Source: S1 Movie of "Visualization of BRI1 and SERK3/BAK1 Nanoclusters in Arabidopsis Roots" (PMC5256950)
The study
The authors image the receptor BRI1 and co-receptor SERK3/BAK1 in live Arabidopsis thaliana root epidermal cells, and ask how they are distributed at the plasma membrane and whether hormone signalling changes this. They use variable-angle epifluorescence microscopy (VAEM), which lights only a thin layer at and just beneath the cell surface.

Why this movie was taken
It is a control with a marker of the endoplasmic reticulum (ER), showing what VAEM picks up from internal membranes near the plasma membrane. One greyscale panel; brighter means more ER marker. The caption names the marker VMA21-GFP, but the text citing this movie describes WAVE6-mCherry, so which one is shown is unsure. No treatment is mentioned. The methods give one frame every 100 ms for VAEM movies, but no clock is printed and the playback sampling of this file is not confirmed. Scale bar 10 µm.

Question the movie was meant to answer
What does the ER marker look like near the cell surface, and does its pattern change over time?

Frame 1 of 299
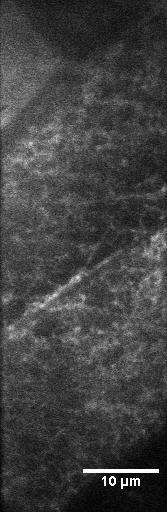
These are root epidermal cells, each with a large vacuole pressing a thin layer of cytoplasm against the plasma membrane. The cortical ER lies in this layer as a network of tubules, three-way junctions and flat cisternae. In plant cells generally, myosin XI motors on actin remodel this network (PMC4033215), while ER–plasma membrane contact sites hold some points in place (PMC5100027). The ER makes and folds membrane proteins, BRI1 among them, so VAEM could pick up internal membrane beneath the plasma membrane as well as surface receptor. This control asks what such membrane looks like and whether it moves; whichever marker is shown, it reports ER.

At the start, the ER already reaches into the illuminated layer as a faint mesh around darker gaps, mostly 2–3 µm across, rather than as scattered, separate spots. A bright oblique strand runs beside a straight, dark lane just under 1 µm wide, with a second, fainter line of ER on the lane's other side. ER lining both sides of a wall between two cells would look like this, so a cell border is the likeliest reading, although no wall marker confirms it. The dark corners are probably surface curving out of the illuminated layer. One frame cannot tell anchored from moving ER.

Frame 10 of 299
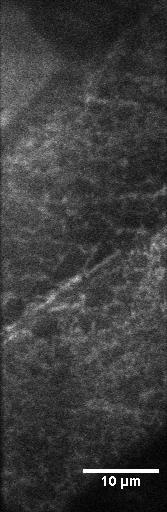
The cortical ER keeps most of its network over these nine frame steps (about 0.9 s if the methods' rate applies), so remodelling is slower than the flicker of single frames suggests. The oblique strand, the dark lane beside it and the short branch below it all hold their courses, and the tubules that outline elongated gaps above the strand, including one rising from it at an angle, were already there at the start. In other plant cells, part of the ER is likewise relatively persistent while the rest moves and remodels (PMC4033215).

The clearest change is near the upper edge of the tissue, where a tubule about 6 µm long that was faint at frame 1 becomes more distinct by about frame 7, with a bright point, probably a junction, at one end. Because its course was already occupied, it more likely gained membrane or moved closer to the plasma membrane than grew out anew.

Brighter patches along the strand flicker too noisily to show ER membrane sliding along it. The strand's stability fits a cell border, though a long-lived actin bundle could also hold a straight strand.

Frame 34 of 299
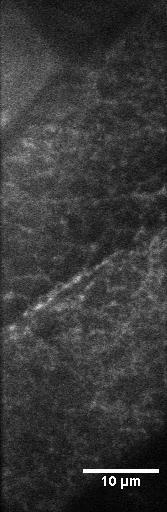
The cortical ER is remodelling slowly in a few places while most of its network persists. The tubule near the upper edge of the tissue stays distinct to about frame 22 and then weakens, but its course can still be followed at frame 34, so it has lasted at least three seconds if the 100 ms rate applies. It dims along its length without a clear retraction from its tip, so it is probably sinking out of the thin illuminated layer or losing membrane rather than being pulled back.

The branch below the oblique strand stays in place and becomes slightly fainter. By frames 28 to 34 a short new segment lies just below the dark lane, parallel to the strand, where it lines the near side of a small dark mesh. It could be a tubule that slid or extended along the border, probably on actin.

The strand keeps its course, as do the elongated gaps above it and a tubule at the tissue's right side. Contact sites and the geometry of a cell border could both hold ER in place there, but the movie labels neither.

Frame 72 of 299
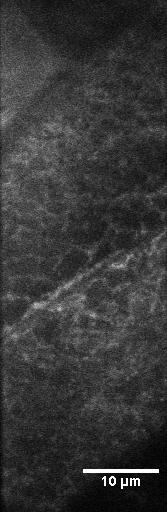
The cortical ER is widening one mesh just below the oblique strand and beginning to gather membrane beside it. The mesh is already a small dark gap at frame 34, about 2 µm across, and reaches about 3 µm by frame 47 as the fine tubules around it shift, which is what sliding or fusing tubules would do, although some may have left the illuminated layer. It stays open to frame 72 while its outline changes.

A bright patch appears below the dark lane by about frame 40, is compact near frame 53 and lengthens into a short, kinked segment by frame 72. This could be a small cisterna forming and being drawn out, probably by myosin on actin, or membrane gathering there.

Above the lane, the tubule rising from the strand and the elongated gaps on either side of it persist throughout. The two sides of the lane therefore behave differently, with large, lasting meshes above and finer, more changeable ones below, which fits ER in two separate cells. The right-side tubule keeps its place, and the upper-edge tubule is breaking into fragments.

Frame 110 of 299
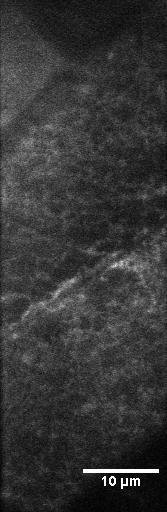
The cortical ER is accumulating membrane in a bright arch just below the dark lane, while the oblique strand stays intact. The kinked segment looks more diffuse around frames 78 to 84, then regathers from about frame 91 and brightens steadily into an arch along the upper rim of a dark mesh by frame 110. A flat cisterna growing at one site would look like this, though ER rising towards the membrane would also brighten.

The strand remains continuous on its original course through frames 104 to 110, with a thick lower stretch and a thinner upper stretch reaching past the start of the arch, so single frames in which it looks broken reflect noise. The dark lane also stays open, with the strand on one side and the arch on the other, so the arch probably belongs to the lower of two neighbouring cells.

Above the lane, the tubule rising from the strand leans towards it from about frame 84, narrowing the gap between them. In other plant cells, ER tubules slide sideways and join into new polygons (PMC4033215), and this movement looks like such a slide.

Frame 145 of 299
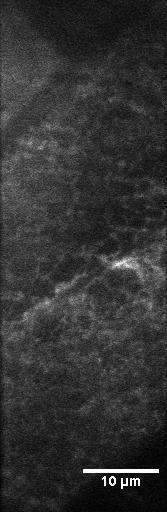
The cortical ER is concentrating still more membrane in the arch, which becomes the brightest ER in the field. The arch brightens by frame 122, divides into two patches near frame 133, the larger briefly ring-like, spreads by about frame 139, and is compact and brightest at frame 145. Membrane is probably shifting within a cisterna held at one site, with small openings forming and closing.

The oblique strand stays continuous, and the dark lane keeps the same position between strand and arch. The two parallel lines of ER, about 1.7 µm apart, are thus a lasting feature rather than a new doubling, as expected for ER on either side of a cell wall.

Above the lane, the tubule that leaned towards the strand has spread sideways by frames 114 to 120 and now encloses a rounded polygon, which persists to frame 145. Meshes towards the tissue's right side also become smaller around frame 131, so ER there is dividing its network more finely.

In the upper tissue, a patch 1–2 µm across gathers by frame 116, rounds up near frame 127 and fades by about frame 139 without travelling, as a transient cisterna or ER briefly nearing the surface would. An arched tubule near the upper edge is visible at frame 145.

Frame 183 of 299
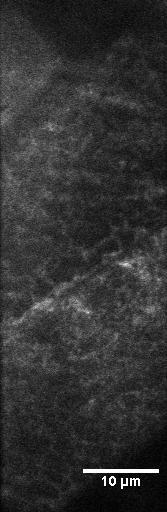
The cortical ER is spreading membrane out of the bright arch and then regathering some at the same place. The arch extends into a band with two patches by frames 154 to 158 and dims by frame 170 into a fainter mesh, and a smaller compact patch returns near its original site by frames 177 to 183. That return suggests a preferred site, perhaps a junction held by a contact site or actin, although ER moving into and out of the illuminated layer would also fit.

The oblique strand stays continuous beside the unbroken dark lane, with its brightest part now lower along its course. Below it, in the same cell as the arch, a side tubule becomes visible around frame 158 and strengthens steadily into a short bright segment by frame 183, so this cell's ER is gathering at a second site as well.

In the upper tissue, the arched tubule already present at frame 145 grows longer and clearer from about frame 164, with a dark gap opening beneath it. A longer, thin tubule running across the upper cell towards the tissue's right side also gains contrast from about frame 150, so remodelling isn't confined to the border.

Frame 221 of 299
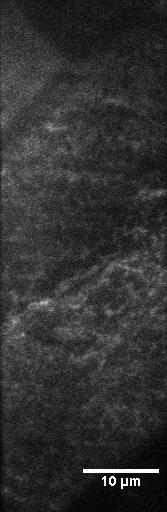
The cortical ER has replaced the compact patch on the arch with a long, curved tubule along one side of the dark area below it. The patch is still bright at frame 191 but gone by about frame 196, roughly half a second if the 100 ms rate applies. A rim that was faint before then brightens by frame 202 and runs down the side facing the oblique strand by frame 215. Fine tubules cross the area inside it, which spans about 5 µm, so it is a group of small meshes rather than one empty gap. A small cisterna probably drained into tubules, although ER already there could have risen into the illuminated layer.

The rim runs parallel to the strand with the dark lane between them, as ER lining the lower cell's side of a shared wall would.

The side segment below the strand fades by frame 196. Nearby, an older round gap about 3 µm wide gives way by frames 208 to 221 to an oval brighter area with a dark border beneath it, perhaps ER around an organelle shifting underneath.

The right-side tubule brightens in place by frame 215, and the upper-edge tubule persists, which fits local anchoring amid remodelling.

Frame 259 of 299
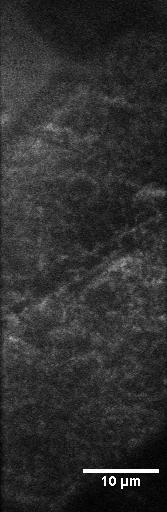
The cortical ER is gathering membrane back at the arch for a third time. The arch thickens by frame 234 around a small rounded opening about 2 µm across, which closes by about frame 246 as the membrane becomes a compact patch, brightest near frame 253; by frame 259 it is spreading into a band parallel to the oblique strand. The closing of an opening fits tubules widening and merging into a cisterna. This repeated return strengthens the case for a preferred site, probably where actin or contact sites favour ER accumulation, although the same membrane need not be returning.

The bright patch on the strand's lower stretch dims slowly but remains visible, and the strand as a whole now stands out less from its surroundings, as if ER there has thinned or moved deeper. From about frame 246 a thin tubule follows the border past the arch towards the tissue's right side, on the upper cell's side of the dark lane. ER thus lines both sides of the lane along most of its visible length, as at a wall between two cells.

In the upper cell, the long thin tubule is at its clearest around frame 240. The right-side tubule broadens but stays in place.

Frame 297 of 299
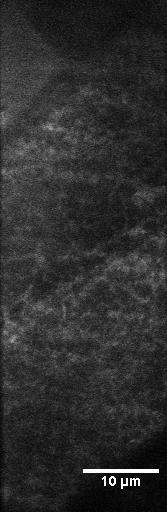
The cortical ER is opening the gathered band at the arch back into network. The band is narrow and straight at frame 265, broadens by frame 272, and by about frame 276 has a small opening within it. It then splits into patches and is a dimmer, looser mesh by frame 297. In plant ER, cisternae open into tubules in this way, and myosin XI-K and XI-1 are implicated in that opening (PMC5216105), though some membrane here may simply have left the illuminated layer. Part of the dimming across the whole field is bleaching, but the arch also fades relative to its surroundings.

In the upper cell, the long thin tubule reaching towards the right-side tubule persists throughout, while the upper-edge tubule holds to about frame 284 and then weakens. The right-side tubule is now a dimmer, diffuse patch at its old site, so what lasts there is probably a preferred location rather than a fixed tubule.

The dark lane still separates the two lines of ER along the oblique course. Overall, the ER near the surface appears as a slowly changing mesh with recurrent gathering sites, not as scattered, stationary spots, and the lane is best read as a border between two cells.

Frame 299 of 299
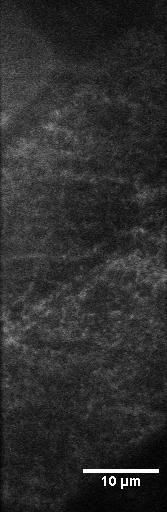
The cortical ER keeps its layout over these last two frame steps (about 0.2 s if the methods' rate applies), and its frame-to-frame change is no larger than the usual noise, so no remodelling can be claimed here. The arch, the border lines on either side of the dark lane and the diffuse right-side patch all hold their places, while spots along the lower part of the strand flicker without clear travel.

The long thin tubule reaching towards the right-side patch is still present at frame 299. It has held its course for many seconds, so small differences in its brightness between these frames say nothing about its behaviour.

The movie ends with a faint mesh whose framework outlasts many of its smaller tubules. Movement of this mesh fits actin–myosin activity and local anchoring, but the movie labels neither actin nor contact sites, so those causes remain inferences.

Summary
In these root epidermal cells, the cortical ER forms a mesh of tubules, junctions and probably small cisternae in the thin cytoplasm beneath the plasma membrane. In other plant cells, myosin on actin reshapes such a mesh (PMC4033215) while contact sites hold some points (PMC5100027). Times here assume 100 ms per frame, about 30 s in all.

From frame 1 to frame 299, a straight dark lane just under 1 µm wide runs obliquely across the field with a line of ER on each side, most likely the wall between two neighbouring cells. The strand on its upper side stays continuous but loses contrast in the second half. Below the lane, membrane gathers from frame 40 (4 s) into an arch that peaks by frame 145 (14 s), spreads by frame 170, regathers by frame 183, drains within about half a second near frame 194 (19 s), gathers again by frame 253 (25 s) and opens into a looser mesh by frame 297. Above the lane, a tubule leans towards the border and encloses a new polygon by frame 120 (12 s). The network's similarity to itself falls by half in about 7 s just below the lane and about 16 s above it. Whole-field brightness falls by about a quarter, probably from bleaching.

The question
Near the cell surface, the ER marker appears as a faint, uneven mesh of tubules around dark gaps mostly 2–3 µm across, with brighter strands and patches, rather than as scattered, separate spots (frames 1, 72 and 145). Its pattern changes over seconds, as meshes widen, tubules slide and fade, and bright membrane gathers and spreads (compare frames 72, 145, 196, 253 and 299), but many tubules last ten seconds or more. Much of the frame-to-frame flicker is noise.

The movie answers both parts clearly for this field. The study's BRI1-GFP (without added hormone) and SERK3-GFP movies show densely packed spots with no such mesh, so the control can tell ER from receptor pattern, although BRI1 isn't labelled in the same cell. It answers only partly what drives the change, because actin and contact sites are unlabelled and depth is unmeasured. The rates are provisional and the marker's identity is unsure.

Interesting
First, ER repeatedly gathers at the arch (frames 145, 183 and 253). This could mark a contact site or an actin junction that favours cisternae, or ER rising into the illuminated layer. I'm fairly sure the site recurs and unsure of its cause. Imaging the ER with a contact-site marker such as VAP27 or SYT1 and an actin marker, then depolymerising actin with latrunculin B, would separate these.

Second, the ER below the lane changes about twice as fast as the ER above it. Neighbouring cells may differ in actin–myosin activity or in ER–plasma membrane contact, but the regions compared are small. I'm fairly sure of the border and unsure about the difference. A plasma membrane or wall stain would confirm the border, and measuring many cell pairs would test the difference.

Third, a round dark gap about 3 µm wide below the strand's lower stretch lasts from frame 1 to about frame 196, then gives way to an oval brighter area with a dark border. An organelle could be excluding ER there and then shifting, or the ER could be changing depth. I'm fairly sure of the change and unsure why. Plastid and mitochondrial markers with depth imaging would test this.

